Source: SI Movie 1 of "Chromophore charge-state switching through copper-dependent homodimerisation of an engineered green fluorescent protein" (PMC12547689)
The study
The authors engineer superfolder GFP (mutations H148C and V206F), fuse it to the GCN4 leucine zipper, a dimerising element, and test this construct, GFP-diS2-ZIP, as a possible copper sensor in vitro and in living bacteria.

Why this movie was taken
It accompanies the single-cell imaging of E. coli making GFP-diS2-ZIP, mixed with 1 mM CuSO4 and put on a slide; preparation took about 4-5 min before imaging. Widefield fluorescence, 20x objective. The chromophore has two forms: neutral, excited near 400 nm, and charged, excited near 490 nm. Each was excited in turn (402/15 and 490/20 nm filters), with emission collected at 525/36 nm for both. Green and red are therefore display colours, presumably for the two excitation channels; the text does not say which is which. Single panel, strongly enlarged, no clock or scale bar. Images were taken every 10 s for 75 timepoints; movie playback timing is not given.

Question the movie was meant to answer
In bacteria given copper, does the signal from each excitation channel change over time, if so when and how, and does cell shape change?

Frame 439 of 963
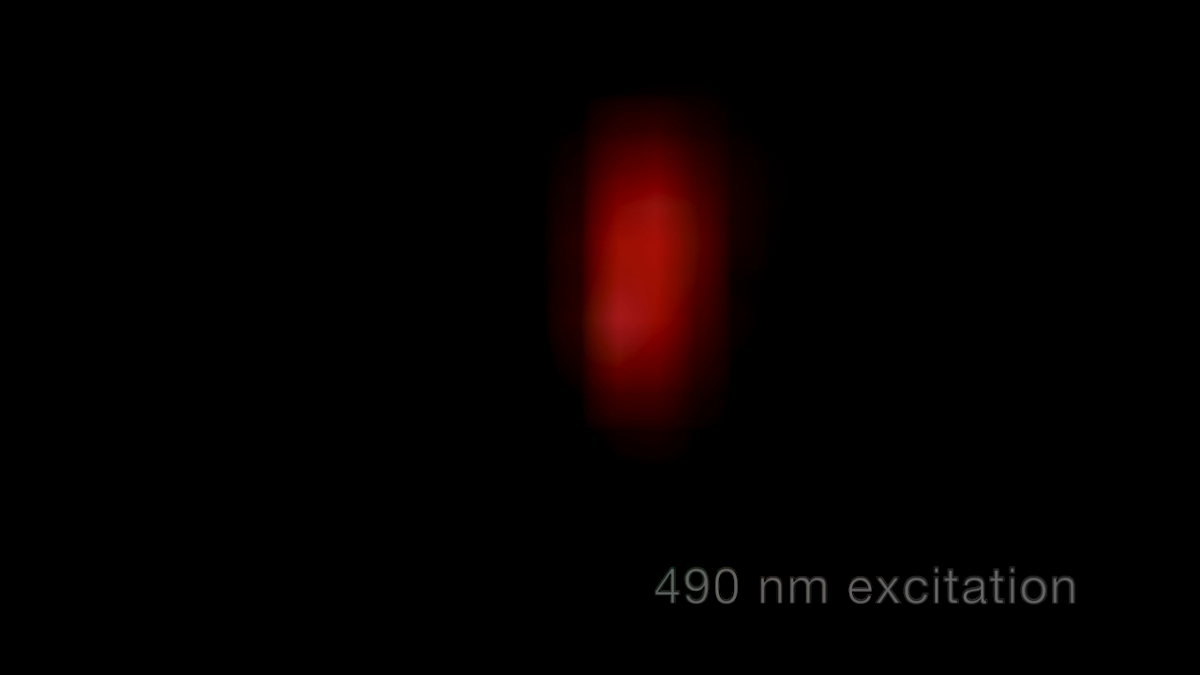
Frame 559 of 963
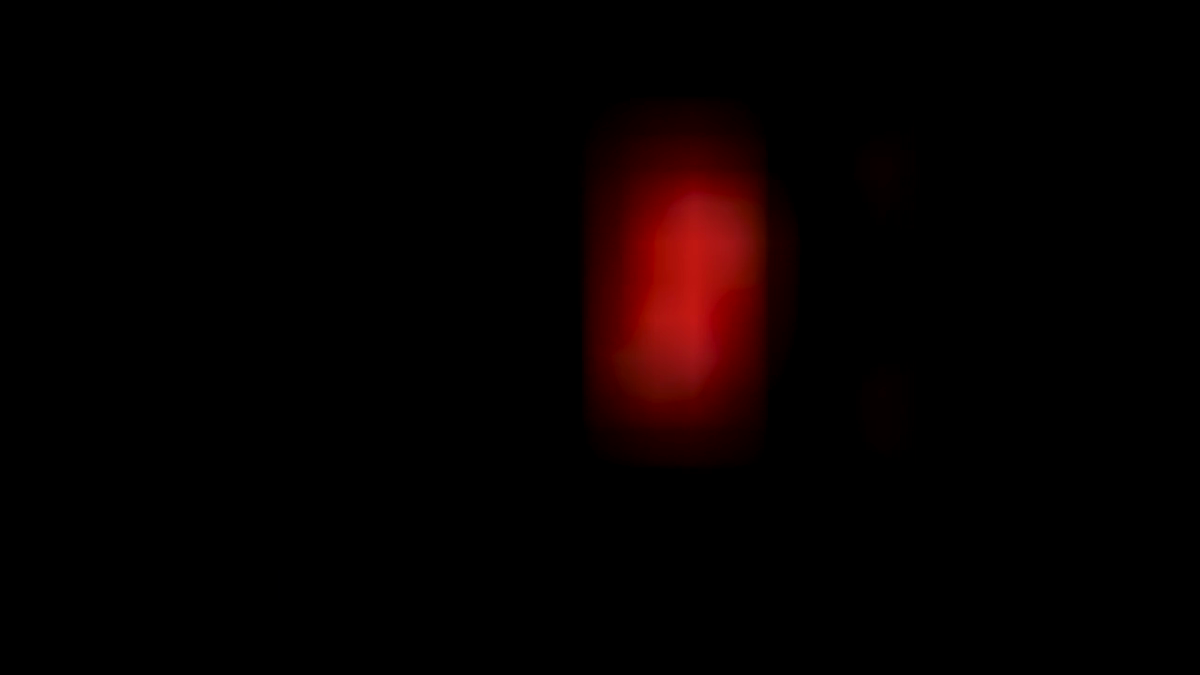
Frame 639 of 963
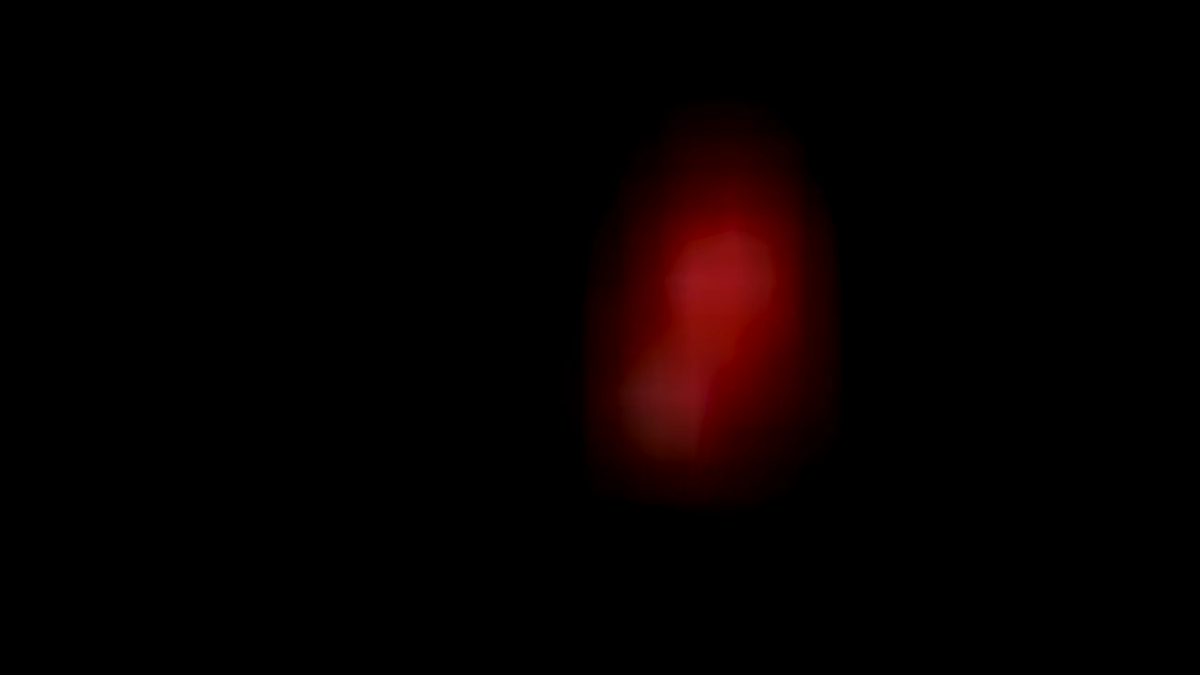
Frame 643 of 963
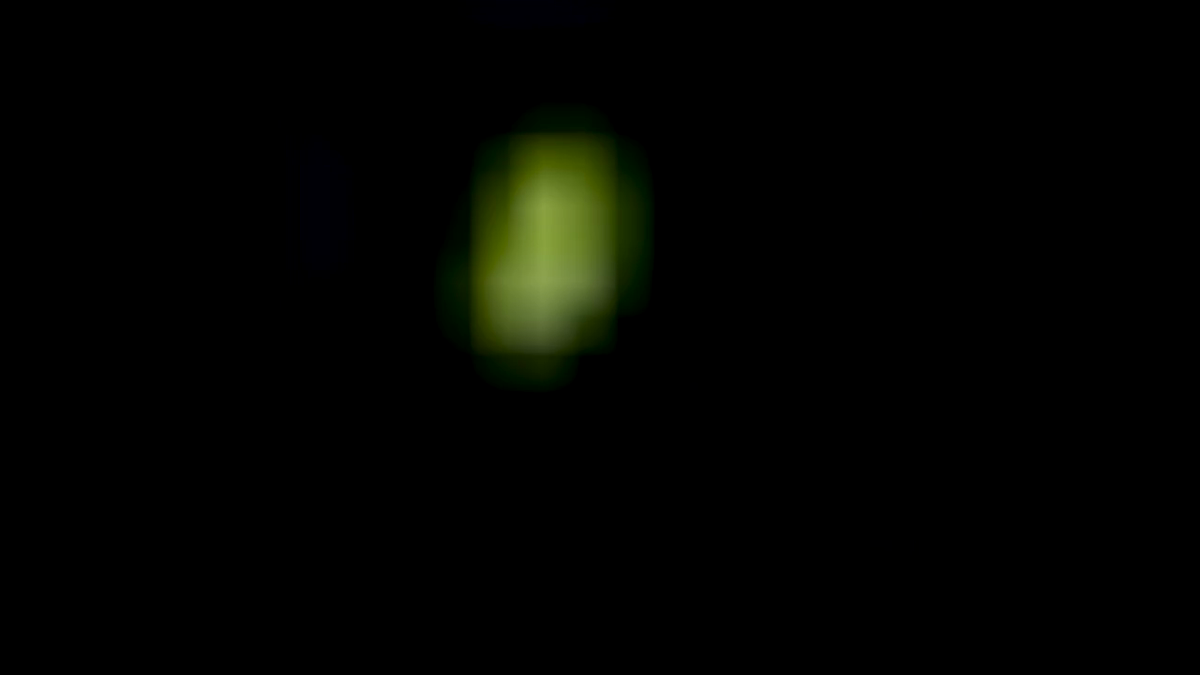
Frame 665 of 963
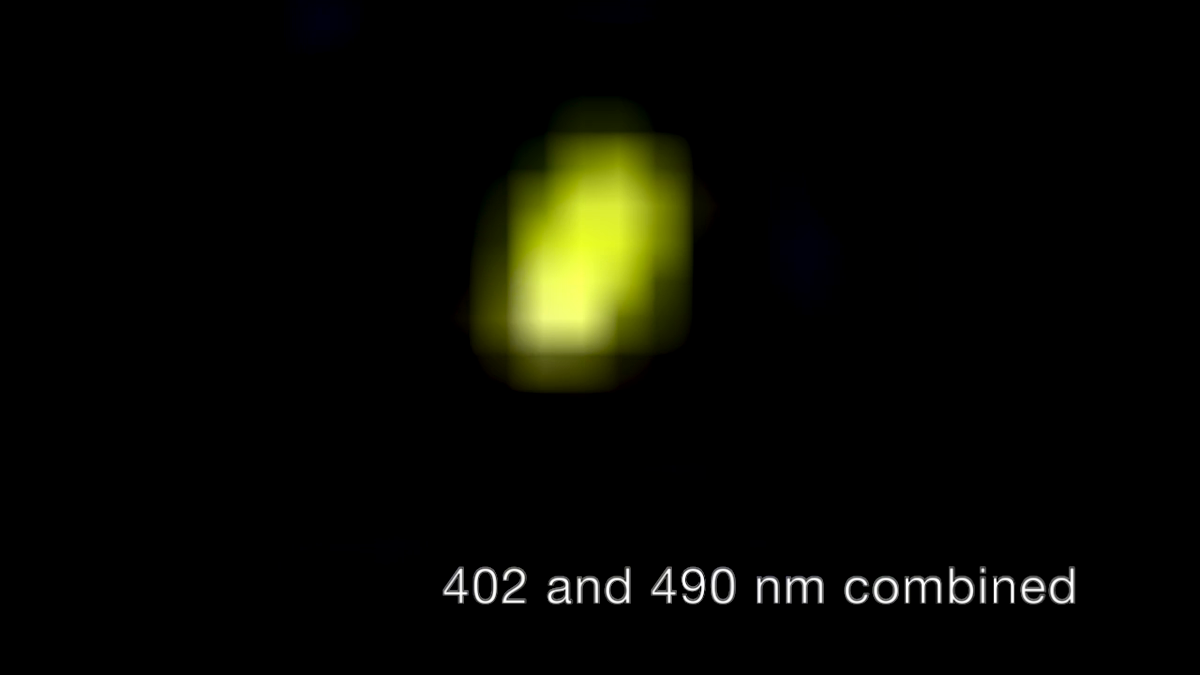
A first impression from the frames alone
Charged and neutral signals do not trade one for one: the charged form plateaus while the neutral form keeps draining. Seen: after about 4.5 min the 490 nm signal gains only modestly and then levels off, while over the same stretch the 402 nm signal falls to about a fifth of its peak. A simple two-state switch with constant brightness would give both signals the same time constant. Inference: there may be an intermediate with charged chromophore, a later step that darkens the remaining neutral chromophores (for example blocked excited-state proton transfer), partial copper quenching that offsets conversion, or bleaching. The overlay cannot settle this because its charged channel saturates, and black level exaggerates the early charged rise in the single clip.

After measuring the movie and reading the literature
Copper sensor signals do not trade one-for-one
In both copper-treated bacteria shown, the sensor's 402 nm signal falls much more than its 490 nm signal rises; loss of fluorescence during imaging plus display settings would explain this without new sensor chemistry, but the cause is untested.

The decisive tests cannot be run: there are no copper-free illuminated cells, no raw unclipped traces and no lower-exposure series. One check went partly against my reading: a purely shared fluorescence loss should shrink both channels equally, and in 2 of 2 cells 402 shrinks more.

This sensor pairs two GFPs when copper arrives and moves the chromophore from a neutral form, excited near 402 nm, to a charged form, excited near 490 nm. In a loss-free switch both signals read one conversion and share one time course. The first reader saw 402 drain after 490 had levelled off.

What is seen: after about 270 s, 402 falls far more than 490 rises in 2 of 2 cells and 4 of 4 renderings. In the main cell 402 loses about 73% while 490 gains about 30%; in movie 2, 402 loses 77-78% while 490 changes by -0.5% and +5%. The plateau is weaker. Movie 2 shows it in both renderings, with unequal time constants. The main movie shows it only in the clip, whose brightness scale changes over time with jumps near frames 381 and 421; its unclipped overlay flank keeps rising.

The paper plots only the 490:402 ratio for 23 cells (Fig. 6b), which cancels shared loss. Its stills show 402 fading while 490 looks similar at 500 and 700 s.

Inference: the published ratio and in vitro spectra imply about 60% conversion. From 270 s, 490 should nearly double and 402 fall by about a quarter. Both channels fall short in both cells, as a loss of total fluorescence would give. Against this, a simple product of 402 and the published ratio predicts a later 490 decline that neither movie shows, unless a hidden black-level pedestal is assumed; with 30% it then overpredicts movie 2. So the model is plausible, about 65%, and not a fit.

The cause is untested. The same group's sfGFP lasts 106 s under constant 490 nm light with a stronger objective; 37.5 s of 490 exposure here is too little alone. Light at 402 nm, copper quenching (known in engineered FPs), focus change or display error must contribute. Display clearly exaggerates the main clips (12-fold against 6-fold), but not movie 2's cores (5.6 and 7.2).

I judge this mostly ordinary: a real imbalance in two cells, a doubtful plateau in the main one, and no evidence that requires new chromophore chemistry. Selective darkening of neutral chromophores stays possible but untested.

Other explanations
(a) Display alone (time-varying 490 rendering, black level, clipping). For; the main overlay flank does not plateau. Against: movie 2 has a steadier mapping, roughly the published ratio change in its cores, and a flat 490 in unsaturated flanks while 402 falls 7-fold. About 20% as the whole story; a sure contributor in the main movie.
(b) Extra chromophore state, or selective darkening of remaining neutral chromophores. For: the 402 shortfall exceeds the 490 shortfall in 2 of 2 cells; unequal time constants in 3 of 4 renderings. Against: black-level clipping gives the same sign, and a common loss also gives unequal apparent time constants; endpoint absorbance spectra cross near 430 nm (Fig. 5b; Fig. S12), as two states would, though these are in vitro endpoints. About 8%.
(c) Copper quenching as the main loss. For: 1 mM CuSO4; copper quenches engineered FPs (PMC3994163). Against: quantum yield of GFP-diS2-ZIP at ~493 nm is 85% after copper against 78% before (Table 1), though free copper in that measurement is not stated. Untested; one form of the best explanation.
(d) Light-assisted neutral-to-charged conversion by 402 nm exposure. For: imaged cells reach R/R0 ~9 about 1,000 s after copper, where bulk is ~2.5 (by eye). Against: density, mixing and copper access differ, and 490 should rise as 402 falls, which it does not in movie 2. About 5%.

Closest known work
Nearest opened: PMC12547689 (source): the same experiment and cell type, ratio only. What is left beyond it: the per-channel imbalance in the two published cells, and the point that the ratio cannot show a signal loss.
PMC12141695 (opened; same group, lamp, filter and camera): sfGFP bleaches with a 74 s half-life under constant 490 nm light at 100x. Same hardware and FP family; differs in HeLa cells, no copper, no 402 channel.
PMC3994163 (opened, passages): engineered FPs dimmed by Cu2+ through energy transfer. Same: copper lowers FP emission. Differs: designed histidine sites, intensity readout.
PMC5987426 (opened, passages): 470 nm light dims cpGFP reversibly and 405 nm light restores it. Same: illumination can alter the charged-form signal. Differs: another protein, continuous light.
PMC7322130, PMC8418531, PMC7871415 (abstracts only): background-subtraction errors in ratios, and bleaching in time-lapse.

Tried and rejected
Core intensities as a test of the plateau: rejected, overlay red is clipped. Exponential fits as proof of two rate constants: 490 is faster in 3 of 4 renderings, but the main overlay fits fail and a shared loss also gives unequal apparent constants. Constant weighted sum: the trade ratio falls 5.9, 0.33, 0.17 in the main clip core, but goes 3.2, 1.2, 3.5 in the overlay ring, so it is not diagnostic. 402 trace times published ratio: matches an early rise and stall in the main movie, but predicts a later fall not seen in either movie unless a pedestal is assumed. Overlay red as a fixed mix of the two clips: unstable coefficients. Pixel measurement of Fig. 6c: file not in the sandbox. Searches on 402 nm decarboxylation: no paper on this protein.

